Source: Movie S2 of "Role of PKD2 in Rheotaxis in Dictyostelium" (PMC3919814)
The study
The authors expose Dictyostelium discoideum amoebae to fluid flow and compare the migration of wild-type cells with that of knockout strains, each lacking one candidate mechanosensing protein, mostly putative calcium channels.

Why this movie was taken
It shows wild-type cells (strain DH1-10) under flow; companion movies show wild-type cells without flow and a knockout strain with and without flow. Cells attached to a glass coverslip for 30 min in MES buffer with 1 mM calcium, then were placed in a parallel-plate chamber with buffer flowing from right to left (shear stress 4 Pa). Single panel, phase contrast, 10× objective, no fluorescent marker. The red lines are not explained in the caption; they are probably cell trajectories drawn by the tracking software. Images were taken every 15 s for 10 min, but the file has 30 frames, so its exact time span is unsure. No clock is printed. Field 160 × 95 µm.

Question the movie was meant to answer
How do wild-type cells move while fluid flows over them, and does the flow affect the direction or speed of their movement?

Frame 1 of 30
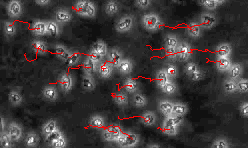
These are single Dictyostelium amoebae, probably vegetative (the stage is not given), gripping a glass coverslip. From other work, such cells crawl by polymerising actin into pseudopods at the front, while myosin II contracts and retracts the rear; adhesion to the glass transmits the force. Without a cue, new pseudopods point in varied directions and paths wander. Flow adds a drag on the cell body and can also steer crawling: in other studies Dictyostelium moved against weak flow and with stronger flow, switching above about 0.6 Pa or above 1 Pa depending on how the cells were grown, and calcium appears to regulate the response (PMC8415421). The 4 Pa used here lies in the downstream range. The buffer supplies 1 mM calcium, so calcium entering through mechanosensitive channels could link the force to the actin machinery, which is the idea the knockouts test.

At this moment the cells are attached, about 10 µm across, mostly rounded to slightly elongated, some alone and some touching in small clusters. None shows an obvious long polarised shape, and one still frame cannot reveal movement. The drawn tracks, however, are already complete, and most have a cell at or near their upstream end and run downstream, so they probably preview the coming paths. If so, many cells will drift with the flow by one or two body lengths, while a few barely move. Whether that is active crawling or passive dragging must be judged from their shape changes.

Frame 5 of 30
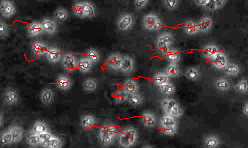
The amoebae have begun to migrate with the flow, each at its own pace. The fastest advance roughly 5-7 µm downstream, over half a body length, along their drawn tracks, which supports the reading that these preview the paths. Meanwhile the large cell with the dot-like track and the other dot-marked cell hold their place, and an untracked cell below the central group goes nowhere.

Such unevenness, with small, repeated steps and changing outlines, fits active crawling better than uniform dragging: shear probably biases where actin protrudes while each cell still cycles through extension and rear retraction. One cell lengthens across the flow as it shifts slightly sideways and downstream, so the bias is not absolute. Drag on weakly attached cells could contribute.

Adhesion also seems to fail in places. A few cells, including one in the central group and a lone one near the upper edge, vanish between successive frames, too abruptly for crawling; the flow probably detached them and carried them off.

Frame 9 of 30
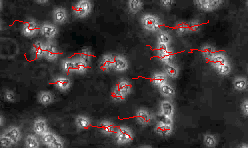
The attached amoebae keep working their way downstream while the shear strips off those with weaker grip. The fastest tracked cells gain about 4-7 µm; if frames are 15 s apart, that is 4-7 µm/min, within the range known for Dictyostelium crawling. The central pair advances together by nearly half a body length, its outlines and internal texture changing at each step, as expected if actin pushes the front and myosin II retracts the rear. Both dot-marked cells still hold their place under the same flow, so drag alone does not set speed; differences in adhesion or in protrusive activity probably matter.

Detachment continues: at least five untracked cells disappear, each between one frame and the next. The elongated cell upstream of the central gap first rounds up, then is gone, which suggests that it lost contact area before the flow carried it off. The tracks therefore appear to follow cells that stay attached, so the measured migration describes the better-adhering part of the population.

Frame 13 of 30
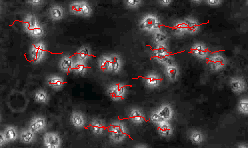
One amoeba now shows active crawling: in a cluster of three it pushes a thin, phase-dark extension downstream, and over the next frames its thicker, brighter body follows, while its upstream neighbour spreads into a wedge. That order fits an actin-driven protrusion gripping the glass before myosin II helps pull the body forward; a dragged cell should shift as a whole. Shear probably biases where the protrusion forms.

The bias is widespread but uneven. Most tracked amoebae gain about 1-5 µm downstream, and many untracked ones move the same way, the fastest lone cell by about 9 µm. Some catch slower neighbours and press against them, while both dot-marked cells change outline yet stay put, so protrusive activity without net advance is possible.

Grip still fails in some cells. One next to the central track first stretches along the flow, then rounds up and disappears, probably because rounding reduced its contact with the glass. At least one other untracked cell is also lost.

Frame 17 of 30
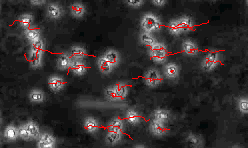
The attached amoebae still advance with the flow, a typical cell by 1-2 µm and the quicker ones by 3-7 µm, so neighbours under the same shear behave differently. The fastest, an untracked cell, gains about 7-9 µm and slips past the stationary large dot-marked cell, then lengthens. Near the downstream edge, one cell separates from its partner and moves about 3 µm obliquely across the flow to touch the neighbouring pair, which is also lengthening toward it. Such a sideways path needs active protrusion and traction, or a pull from a neighbour, because drag acts only downstream.

Adhesion keeps failing. At least five cells are lost, each within one frame interval, including the leading cell of the cluster that had extended the thin protrusion. An active protrusion evidently did not secure it; once it leaves, its wedge-shaped neighbour becomes more compact. A faint streak along the flow axis, present only now, is probably a detached cell or other particle sweeping past during the exposure, far faster than any crawling cell. The second dot-marked cell rounds up yet holds, so rounding does not always precede detachment.

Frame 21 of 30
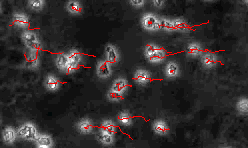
Shape change and transport now separate clearly in one tracked amoeba just upstream of the central pair. It first lies broad and almost still, then contracts into a compact, phase-bright body and moves about 6-7 µm downstream, mostly late in the interval, before flattening somewhat. That sequence fits spreading, then myosin II-driven contraction with release of old contacts, though drag could assist the shift once contact shrinks.

Another tracked amoeba, until now one of the fastest, reverses: it stretches along the flow with a phase-dark upstream end, and its centre backs about 3 µm against the flow until it touches the neighbour behind it. Drag cannot do this, so its own protrusion and traction must, perhaps helped by contact with that neighbour.

The central pair lengthens across the flow, one cell each way, with little downstream gain, again probably by their own protrusions. The pair beside it also reorients without advancing, while other tracked cells gain about 2-5 µm, and the upper pair closes on the unmoved large dot-marked cell.

Five more untracked cells disappear; three become compact and bright just beforehand, as expected if lost contact area precedes detachment. The tracked amoeba's recovery shows that rounding raises the risk without making loss inevitable.

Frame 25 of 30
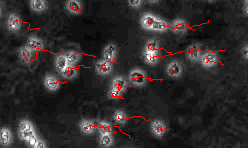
The surviving amoebae now spend much of their activity reshaping and turning, with little downstream gain. Many tracked cells advance 0-4 µm, and a few untracked ones go further: in the cluster nearest the downstream edge, one gains about 6-8 µm and presses in beside its neighbour.

The smaller dot-marked cell now acts against the flow: it pushes out a phase-dark protrusion on its upstream side, spreads, and its centre shifts about 2 µm upstream. In the group with the U-shaped track, one cell curls 4-5 µm across the flow while also moving downstream, and its remaining partner stays put. Drag can explain neither the upstream nor the sideways part, so protrusion and traction, perhaps with a pull between neighbours, must. In the group just upstream, a phase-dark cell pushes out sideways until three cells are distinct. In the upper chain, the middle cell shortens against the stationary large dot-marked cell and a gap opens behind it, as expected from rear retraction.

Two detachments occur: one of the three cells in the U-track group is gone after the first frame interval, and an untracked cell near the upstream edge turns compact and bright, then vanishes. Losses are fewer than before, probably because weakly adherent cells have already gone.

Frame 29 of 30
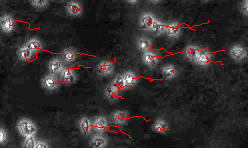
The remaining amoebae keep moving downstream, many now gaining 3-5 µm although others hardly shift, so the slow last interval was a lull rather than a stop. One solitary tracked cell repeats the contraction cycle: it starts broad and phase-dark, becomes compact and bright while advancing about 5 µm, and ends against the slower pair ahead. Myosin II-driven contraction with rear release would explain this, with drag perhaps assisting.

The rear cell of the upper chain closes its gap, again jamming against the unmoved large dot-marked cell. The smaller dot-marked cell slips about 3 µm downstream, which undoes its upstream shift and leaves it close to where it began.

In the former central pair, the untracked cell turns round and bright, then vanishes between frames, while its flatter partner remains; contact area probably made the difference.

Most tracked cells now lie at or just past the downstream ends of their lines, supporting the preview reading. The downstream bias is clear, but its size and any speed effect require the no-flow movie.

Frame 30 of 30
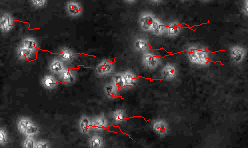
The amoebae finish as they have been moving, in uneven steps that combine reshaping with downstream shifts. In the pair with the U-shaped track, the upstream cell moves about 3 µm downstream and settles more squarely against its partner, which stays in place. That is a large step for one frame interval, though part of it may be reshaping rather than travel. Most other tracked cells shift 0-2 µm, and the large dot-marked cell still does not move.

Several cells contract. A tracked cell just downstream of the three-cell group becomes still more compact and bright almost in place, and two in a separate loose group of four also shrink and brighten, shifting about 1-3 µm. Myosin II contraction or loss of spread contact could explain this; whether they will advance, respread or detach is not shown. No cell is clearly lost in this interval.

Overall, wild-type cells under flow move mainly downstream, by active reshaping with possible help from drag. The movie cannot show whether calcium channels mediate this bias.

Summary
Dictyostelium amoebae crawl by extending actin-driven pseudopods, gripping the glass and retracting the rear with myosin II. Under 4 Pa shear, this cycle ran mostly downstream. Times assume 15 s per frame. From the start to frame 13 (3 min), the fastest tracked cells took steps of about 4-7 µm per minute, but a typical cell gained only 1-2 µm, and one extended a thin protrusion before its body followed. Between frames 17 and 21 (4-5 min), one tracked cell backed about 3 µm upstream. By frame 25 (6 min), many cells reshaped or turned with little gain, then several moved further downstream by frame 29 (7 min). The fastest tracked cells ended about 18-23 µm downstream, others moved only a few micrometres, and the large dot-marked cell stayed put.

Adhesion decided which cells could keep migrating. By rough count, about 60 cells became about 35, through abrupt losses, nearly all by frame 21, and some exits at the edges. Shear-gated calcium entry may link force to actin, but no calcium or actin was imaged here.

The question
On direction, yes: wild-type cells moved in uneven steps, overwhelmingly with the flow; comparing frames 1, 9, 17 and 30 shows this for nearly all tracked cells that moved appreciably. In the companion no-flow movie, wild-type tracks wander, many across this axis, with no consistent drift along it, so the flow is the likely cause. Frame 13 (protrusion before body), the sideways moves by frames 17 and 25, and the upstream shifts by frames 21 and 25 show active crawling. In the companion movie of the pkd2 knockout under the same stress, most cells stayed within a few micrometres. Drag alone therefore need not carry attached cells along, although it may add to wild-type steps, and the two strains may differ in adhesion.

On speed, there is no sign of an increase. The fastest cells averaged roughly 2.5-3 µm/min at 15 s per frame, or about 2 µm/min if the file spans 10 min. Typical displacements per minute were similar to, or slightly below, those without flow (about 2-3 µm in both). This compares one field each, and detachment leaves a better-adhering sample. Another study of the same strain found no directional bias even at high shear (PMC11592243), so conditions probably matter.

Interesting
1. Several cells became compact and phase-bright just before vanishing (by frames 9, 13, 21, 25 and 29), yet others rounded and stayed. Contraction may briefly lower contact area, making detachment likelier; the same strain has been seen to round up, with less contact, before detaching (PMC11592243). I am moderately sure. Interference reflection microscopy under flow, with and without myosin II, would test whether contact area predicts loss.

2. Two dot-marked cells made almost no net advance while neighbours moved on, and the smaller one even pushed about 2 µm upstream by frame 25 before slipping back by frame 29. They may adhere more strongly or lack a stable downstream polarity. The difference is clear, its cause uncertain. Imaging an actin reporter and contact area together, then raising shear stepwise, could separate these.

3. Moving cells caught neighbours and formed chains, as behind the large dot-marked cell (frames 25-30), and some pairs persisted. This could be simple jamming, sheltering from flow or cell-cell adhesion. I am sure of the contacts, not of their meaning. Sparse plating, adhesion mutants and comparing detachment of single and touching cells would help.

